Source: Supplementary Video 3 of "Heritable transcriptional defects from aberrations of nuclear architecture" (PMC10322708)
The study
The authors make human cultured cells mis-segregate chromosomes, so that some chromosomes end up in micronuclei (MN), and use live imaging, immunofluorescence and single-cell sequencing to study transcription and chromatin of those chromosomes.

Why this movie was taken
It follows one reporter locus on chromosome 1 in living, modified U2OS 2-6-3 cells, with micronuclei induced by a mitotic block and release (nocodazole in most experiments). Four panels: merge (top left) and, in inverted grey, GFP-H2B (chromatin, top right), LacI-SNAP (binds the lac operator array and marks the reporter locus, bottom left) and MCP-Halo (bottom right). MCP-Halo binds MS2 repeats in the doxycycline-induced reporter RNA, so a focus marks nascent transcripts; its diffuse nuclear pool also serves to judge nuclear envelope integrity. LacI-SNAP expression is stopped before imaging, so its signal can fade. Labels mark MN cell 1 and MN cell 2. Methods: spinning-disk confocal, 15 min intervals. Printed clock 0 to 1440 min; scale bar 10 µm.

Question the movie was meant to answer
Where does each marked reporter locus go over time, and when, if at all, is it transcribed?

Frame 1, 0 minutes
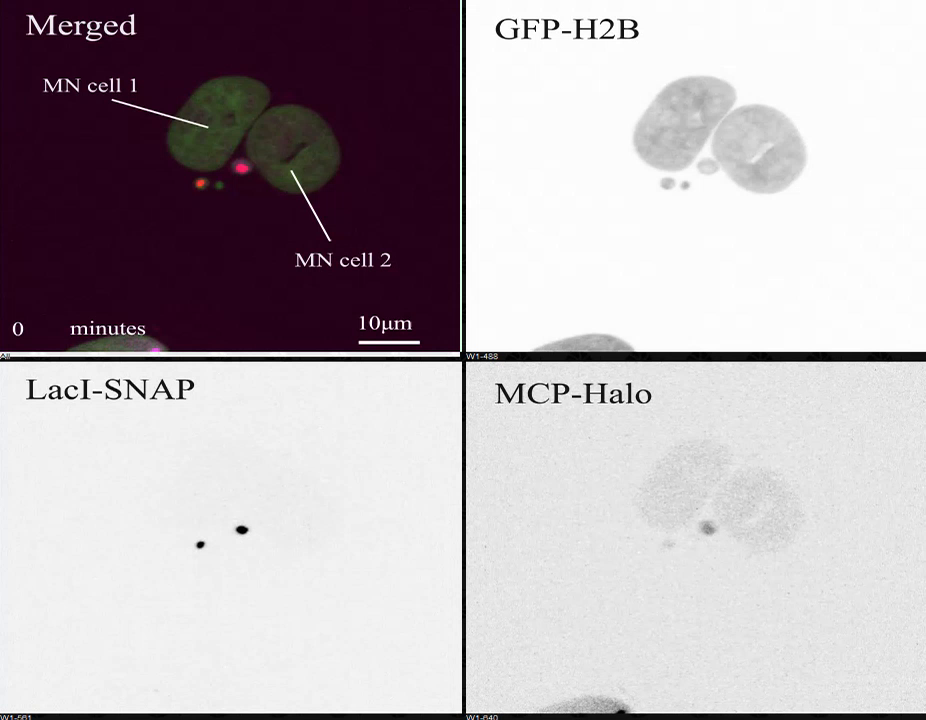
Each of these U2OS cells carries a reporter array on chromosome 1. LacI-SNAP marks the DNA, and doxycycline induces an RNA whose MS2 loops gather MCP-Halo at the site while it is being made. In a normal nucleus, imported polymerase and transcription factors keep such a locus active. A mis-segregated chromosome instead builds its own small envelope, often with poor import and a tendency to rupture. The experiment asks whether the locus can still fire there, and whether it recovers if a later mitosis returns it to a main nucleus.

Both labelled cells are in interphase, with smooth, decondensed H2B chromatin; their closeness suggests they are sisters. Their main nuclei hold diffuse MCP-Halo, so their envelopes are probably intact, but neither shows a LacI or MCP focus. The marked loci lie in two of the three nearby micronuclei. The larger, between the nuclei, holds MCP-Halo about seven times above the main-nuclear level, which suggests an intact envelope and probably reporter RNA. The smaller has strong LacI with a faint MCP patch at that spot, slightly above main-nuclear level, so its envelope probably still holds and its locus may fire weakly. The third micronucleus lacks the locus and any detectable MCP, so it probably imports poorly or has already ruptured. A neighbour at the field edge has a sharp MCP focus in its main nucleus, showing that induction works.

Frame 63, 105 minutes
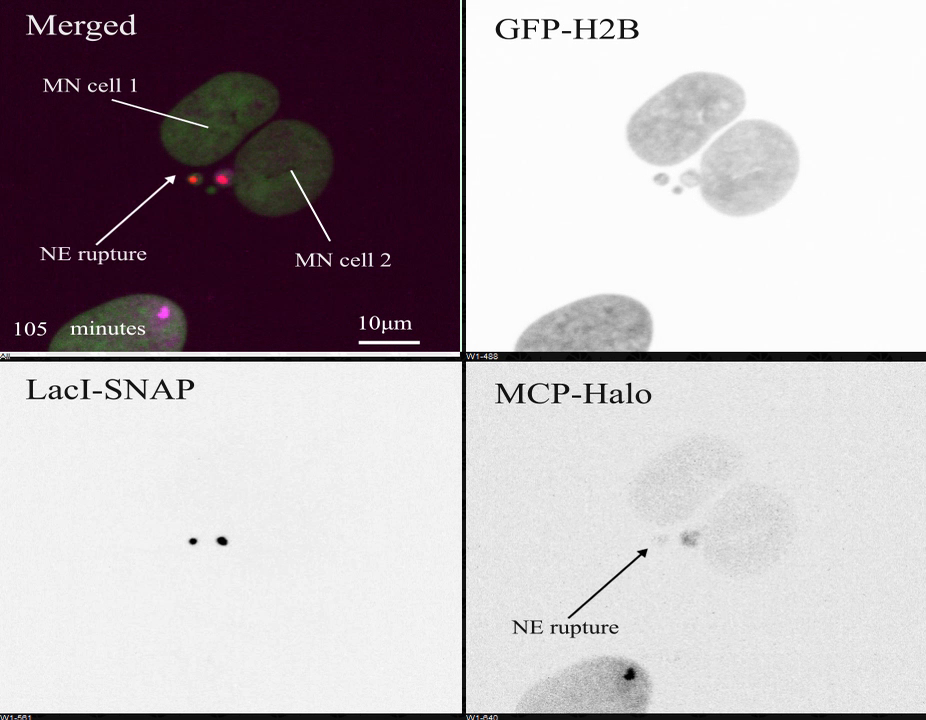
The smaller marked micronucleus holds its compartment for most of this interval and begins to lose it only at the end. For about 90 minutes its MCP-Halo stays nearly twice the main-nuclear level over the LacI spot, so the envelope was probably closed and the locus probably made a little reporter RNA. By 105 minutes, when the authors mark nuclear envelope rupture, the signal has dropped by roughly a quarter but still matches or slightly exceeds the main nuclei. The main nuclei dim slightly too, so the label carries part of the reading that a breach is starting. Free MCP can leak through a tear, whereas DNA-bound LacI and chromatin-bound H2B remain, as seen here. In other work, rupture of micronuclei is frequent and usually irreversible (PMC8080619), which would leave this locus without the factors it needs.

The larger micronucleus, now against nucleus 2, keeps patchy MCP six to nine times above main-nuclear level, consistent with an intact envelope and continuing reporter RNA production. Both main nuclei remain in interphase without foci. The neighbour's strong MCP focus has no visible LacI, so missing LacI alone cannot exclude a reporter locus.

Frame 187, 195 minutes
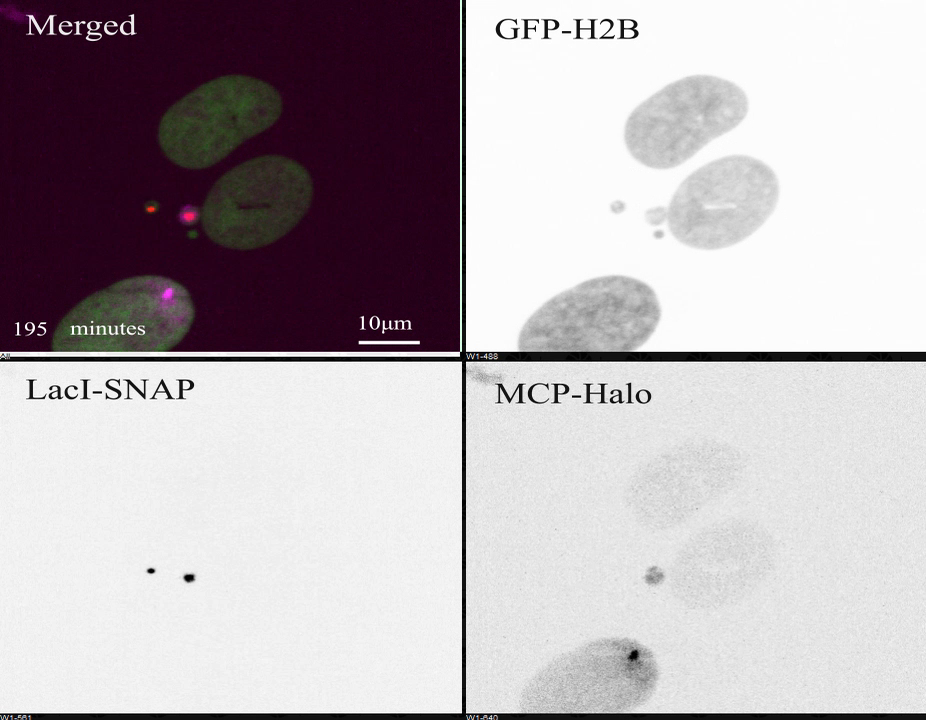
The smaller micronucleus completes its rupture early in this interval and shows no sign of repair. Its MCP-Halo is still near the main-nuclear level at 120 minutes, is lost by 135, and is at background at 195. A resealed, import-competent envelope should let MCP build up again, but none returns, while LacI and H2B remain. The locus is therefore still present, without detectable reporter RNA. With no soluble MCP inside, though, weak transcription could go unseen, so silence is probable rather than proven. Its LacI spot is smaller, which could reflect loss of label, focus or chromatin change.

The larger micronucleus stays beside nucleus 2 and keeps MCP well above main-nuclear level, spread beyond the LacI spot. That fits an intact envelope holding reporter RNA near and away from its gene, although MCP over-import could contribute.

The two main nuclei move apart in interphase. The larger and unmarked micronuclei travel with nucleus 2 while the ruptured one separates from them, suggesting that it belongs to cell 1: probable sisters with loci in contrasting states. The neighbour's locus keeps firing, so induction persists.

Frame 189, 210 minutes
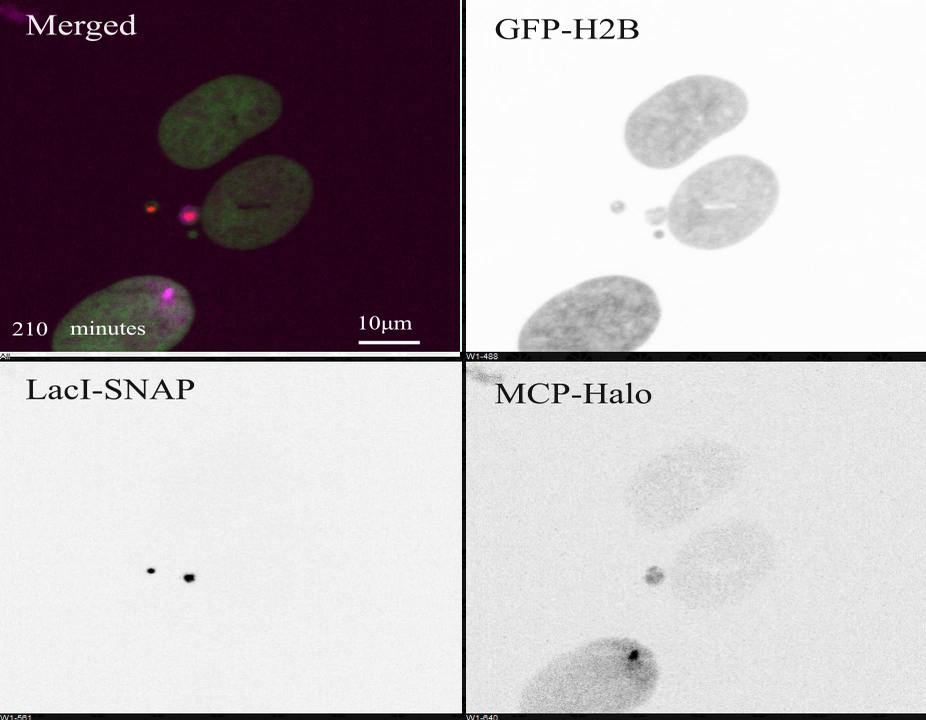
The cells are not seen at a new time here: the clock advances to 210 minutes while the picture is still the exposure first shown at 195. It therefore gives no evidence of change or stability. The state is the one already described: the ruptured micronucleus keeps H2B and a compact LacI spot without MCP-Halo, so its locus yields no detectable reporter RNA. The larger micronucleus beside nucleus 2 holds MCP-Halo well above main-nuclear level, as expected of a closed envelope retaining reporter RNA. A pool of this kind cannot by itself tell ongoing synthesis from slow loss of older transcripts.

Both main nuclei are in interphase without foci, so neither locus has had a mitosis through which to rejoin a main nucleus. The neighbour's locus carries its MCP focus.

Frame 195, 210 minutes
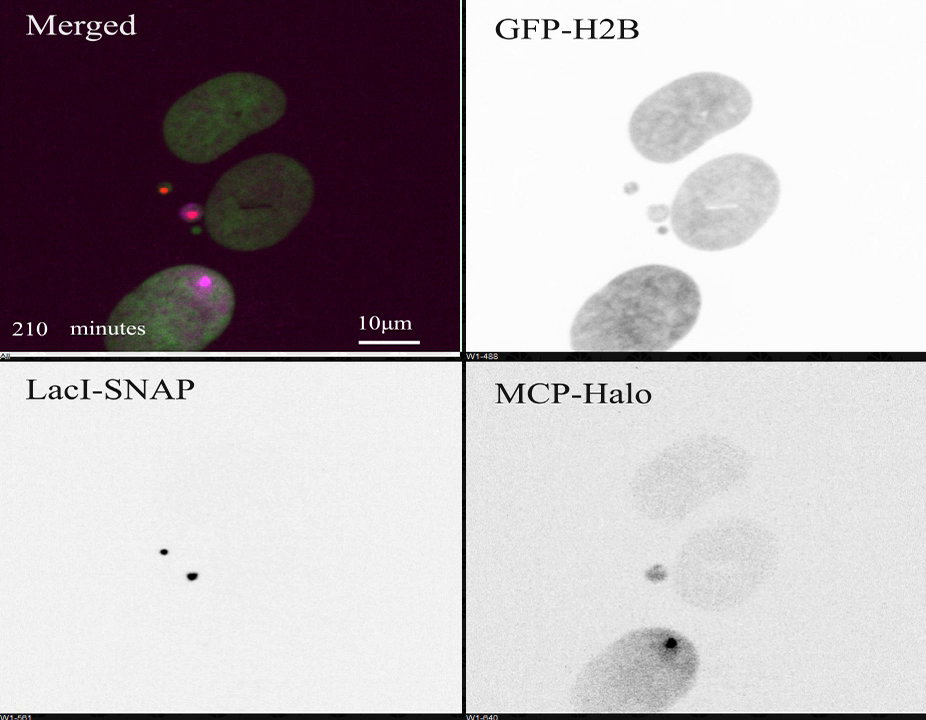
The ruptured micronucleus shifts about 3.5 µm toward nucleus 1 in one 15-minute imaging step, while the larger and unmarked micronuclei stay beside nucleus 2. This supports its assignment to cell 1, probably carried by that cell's cytoplasm or cytoskeleton, though cell borders are not visible.

Moving closer to the main nucleus brings no recovery. The ruptured micronucleus keeps H2B and LacI but gains no MCP-Halo, so there is still no sign of resealed import or reporter RNA. The larger micronucleus holds patchy MCP above main-nuclear level, consistent with a closed envelope and retained reporter RNA; its small change in outline is within frame-to-frame variation.

The neighbour's MCP focus travels with its nucleus and remains strong, so its reporter is probably still being transcribed. Both labelled cells remain in interphase, without main-nuclear foci.

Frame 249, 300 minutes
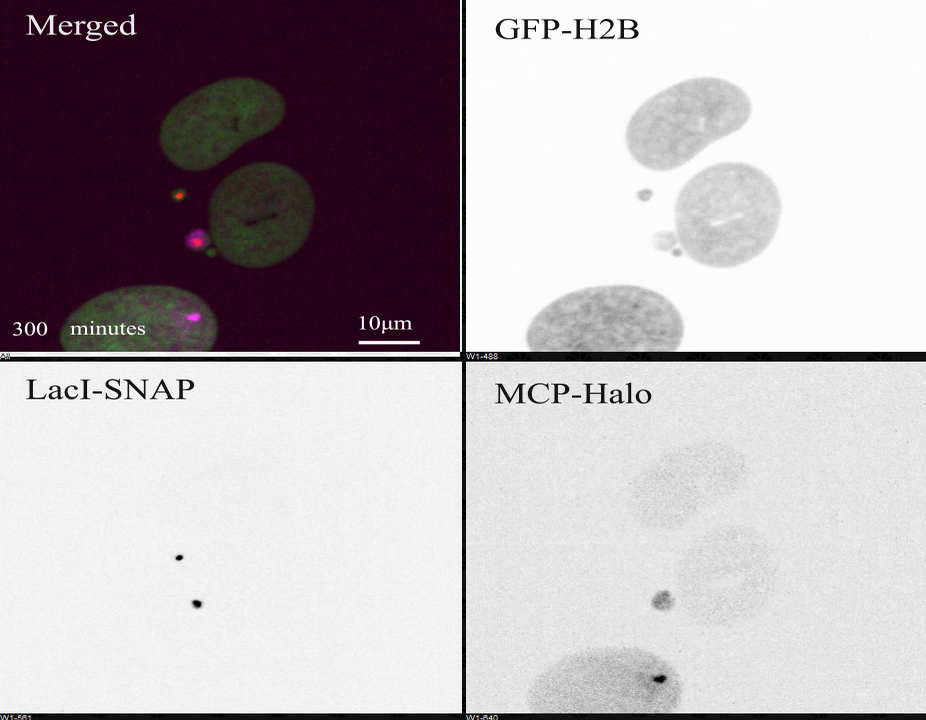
The locus in the larger micronucleus probably stays active, while its ruptured counterpart remains without detectable RNA. The larger micronucleus keeps MCP-Halo well above the main-nuclear level throughout these 90 minutes. Because the patchy pool extends beyond the LacI spot, it probably reports RNA held inside a closed envelope, made by ongoing synthesis or kept from earlier firing. Its pale, open H2B would suit access by polymerase. The ruptured micronucleus keeps small, dense H2B and LacI but gains no MCP-Halo, so it has probably not resealed and resumed import; in other work, ruptured micronuclei often compact their chromatin.

Nucleus 2 rounds up and turns slightly, and the larger and unmarked micronuclei shift along its edge in the same direction, probably coupled to it by cytoskeleton or crowding. The ruptured one drifts separately into the gap between the nuclei, so its assignment to cell 1 remains probable, not proven.

Both labelled cells remain in interphase without main-nuclear foci. The neighbour's focus persists, though smaller and elongated, so induction continues.

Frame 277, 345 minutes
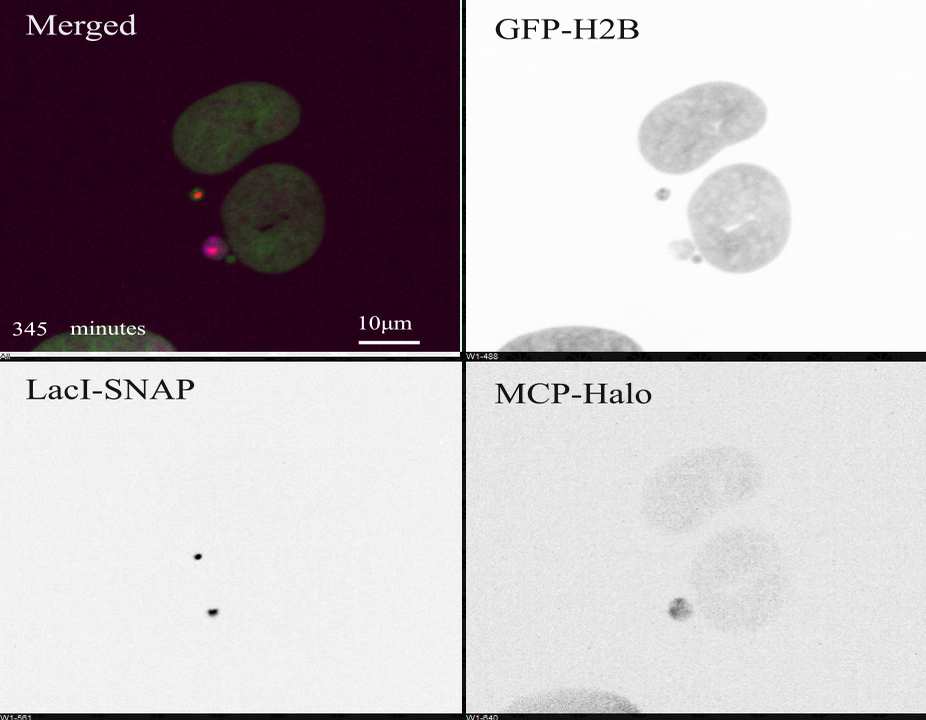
The two marked loci keep their contrasting states. The larger micronucleus still holds MCP-Halo well above the main-nuclear level, so its envelope is probably closed around reporter RNA. The densest MCP lies over or beside its LacI spot, as expected if new transcripts are still forming there, though this patchiness varies too much between frames to show a change in output. The ruptured micronucleus keeps its DNA, LacI and compact H2B but regains no MCP, so hours after the breach there is no sign of repair or detectable RNA.

Both main nuclei and all three micronuclei drift together by about 2–3 µm, probably through cell migration. Because the ruptured micronucleus now moves with both nuclei, this shift does little to settle which cell owns it.

The neighbour migrates mostly out of view, taking its MCP focus with it; this loss does not mean that its gene has shut off. Both labelled cells remain in interphase, so no mitosis has yet offered either locus a route back to a main nucleus.

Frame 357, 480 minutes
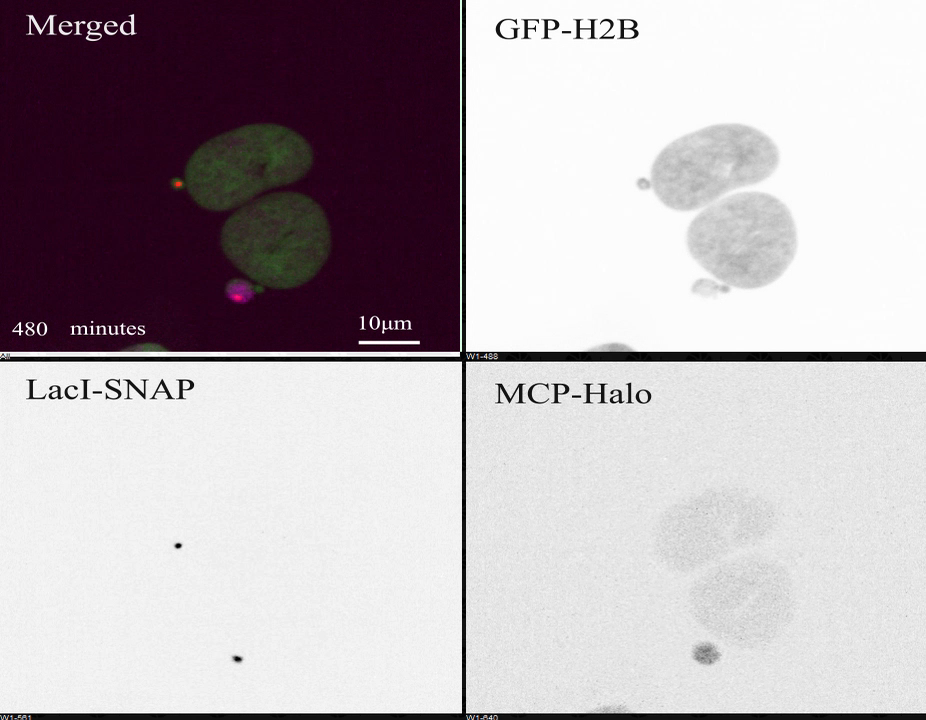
The ruptured micronucleus becomes better assigned to cell 1: it leaves the gap between the nuclei and settles against nucleus 1's outer flank, while the larger and unmarked micronuclei move with nucleus 2. The marked micronuclei roughly double their separation even as the main nuclei converge, so separate cytoplasms probably carry them. Contact with nucleus 1 restores nothing: LacI and compact H2B persist without detectable MCP-Halo, so neither resealing nor reporter RNA is apparent. The larger micronucleus keeps its MCP pool, consistent with a closed envelope retaining reporter RNA.

The edge neighbour enters mitosis. Its MCP focus, back in view at 405 minutes, confirms that it had not shut off; by 420 minutes its chromatin is condensed and MCP is diffuse, as expected once the envelope opens and mitotic kinases suppress transcription, though part of the cell is out of view. The smooth nucleus there at 480 minutes is probably a daughter. Both labelled cells remain in interphase.

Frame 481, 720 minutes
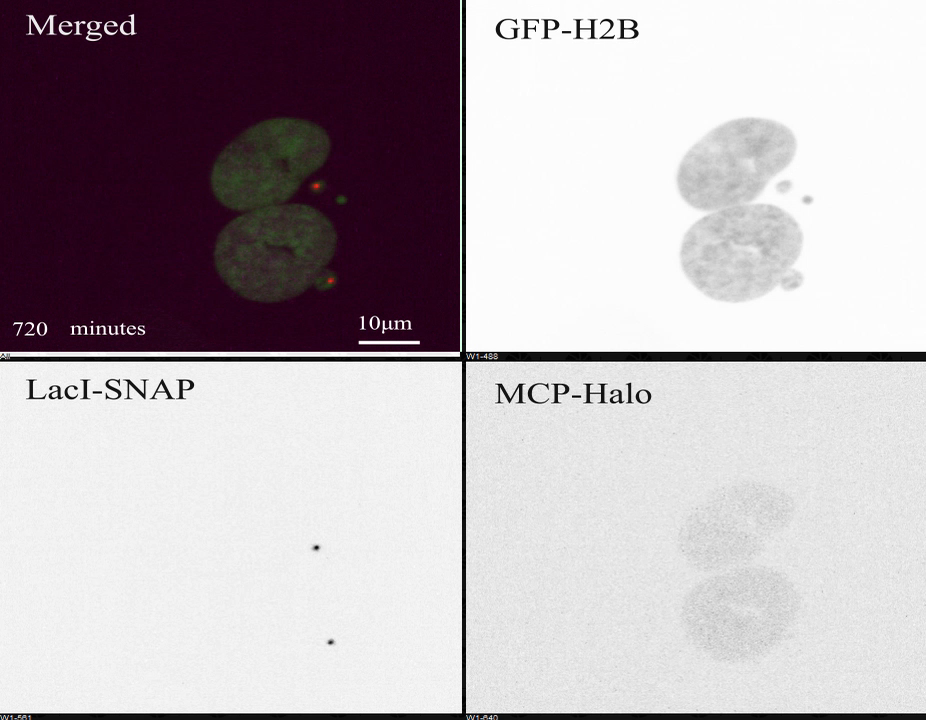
The larger micronucleus now loses its compartment too, so both marked loci end up without detectable reporter RNA. Its MCP-Halo stays high until about 585 minutes, drops to roughly 40 per cent of its total in the next exposure (585–600), when the authors mark rupture, and is at background by 615. Main-nuclear MCP persists, so label fading cannot explain this. Soluble MCP and RNA probably escaped through the torn envelope while LacI and H2B stayed on the DNA. Transcripts still being made would be expected to hold some MCP at the gene, so the lack of a focus suggests that synthesis stopped or fell too low to detect, although the sensor itself is now scarce there. The partial loss at 585–600 could be early leakage or declining output. The chromatin also collapses into an irregular mass around rupture, then looks rounder by 720, yet MCP does not return, so there is no sign of repair.

Cell 1's micronucleus slips through the gap between the nuclei, passing partly out of focus, and emerges beside nucleus 1. The unmarked micronucleus drifts toward it, weakening its earlier assignment to cell 2. Neither labelled cell has entered mitosis.

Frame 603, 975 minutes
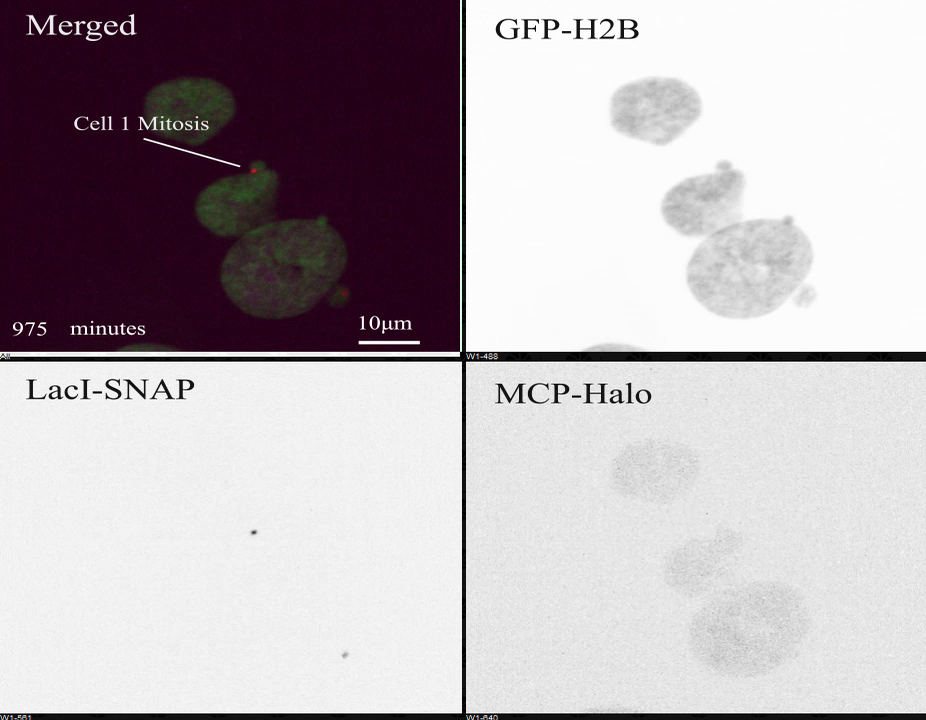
Cell 1 divides, giving its micronuclear locus its first chance to rejoin a main nucleus. Nucleus 1 is still in interphase at 885 minutes and has coarse, condensing chromatin by 915. By 930 its chromosomes are condensed and its MCP-Halo has dispersed, as expected once the envelope opens. The LacI-marked chromatin then lies faint beside the main chromosome mass, probably out of focus and not aligned with it, and cannot be seen while the plate forms at 945. By 960 the chromosomes have separated into two sets that already begin to gather MCP, and LacI reappears at the edge of the set nearer nucleus 2. By 975 both daughters have decondensed chromatin and diffuse nuclear MCP, so their envelopes have reformed and import has resumed.

Only that daughter carries LacI, at the junction between its nucleus and a small H2B-positive bud. Whether the locus is incorporated or packaged in a new micronucleus is unclear. It has no MCP focus, but early G1 may be too soon to judge.

Cell 2 stays in interphase; its micronucleus grows paler, with weaker LacI and no MCP recovery. A small body now touching nucleus 2 may be the unmarked micronucleus, which would restore its cell 2 assignment.

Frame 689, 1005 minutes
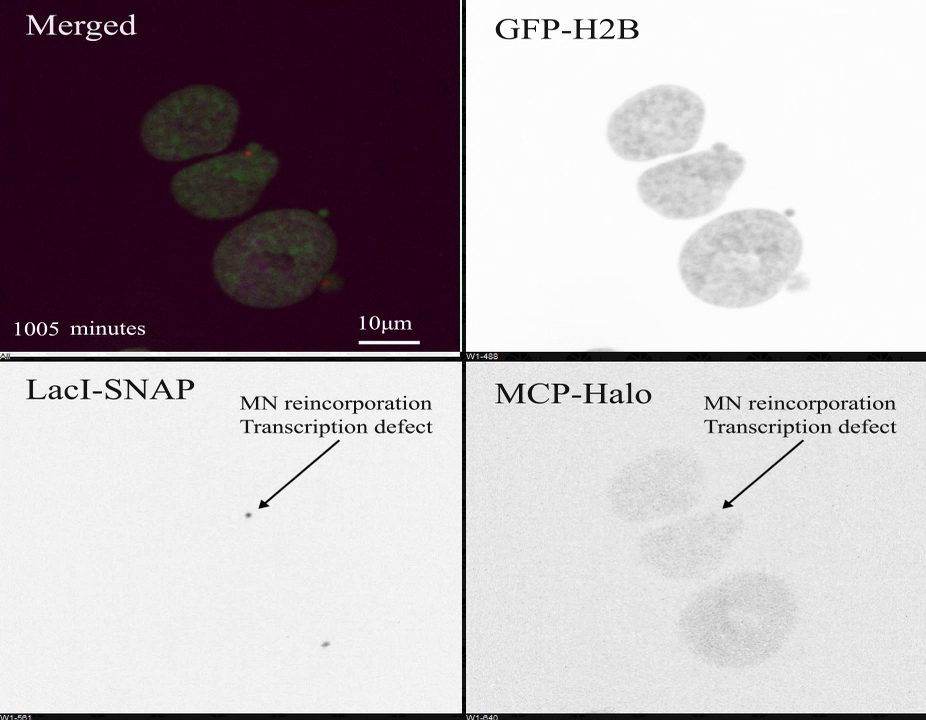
Cell 1's daughters settle further into G1, but the returned locus still does not fire detectably. Both daughter nuclei expand and fill out, with more evenly spread H2B, as expected when imported protein swells a new nucleus and chromatin decondenses. They also move together until nearly touching. LacI travels with the lower daughter, at the nuclear margin beneath the persistent bud. This favours incorporation, the authors' reading, though a locus in the neck or overlapping bud cannot be excluded.

Diffuse MCP-Halo in that nucleus shows that the sensor is imported, yet no focus forms at LacI. Failed import therefore no longer explains the silence if the locus is inside. Chromatin damage or abnormal histone marks inherited from the ruptured micronucleus could explain it, but at most about 75 minutes after condensed chromosomes were seen, slow reactivation remains possible.

Cell 2 stays in interphase. Its marked micronucleus presses closer to nucleus 2 and keeps LacI without regaining MCP, so contact alone still rescues nothing.

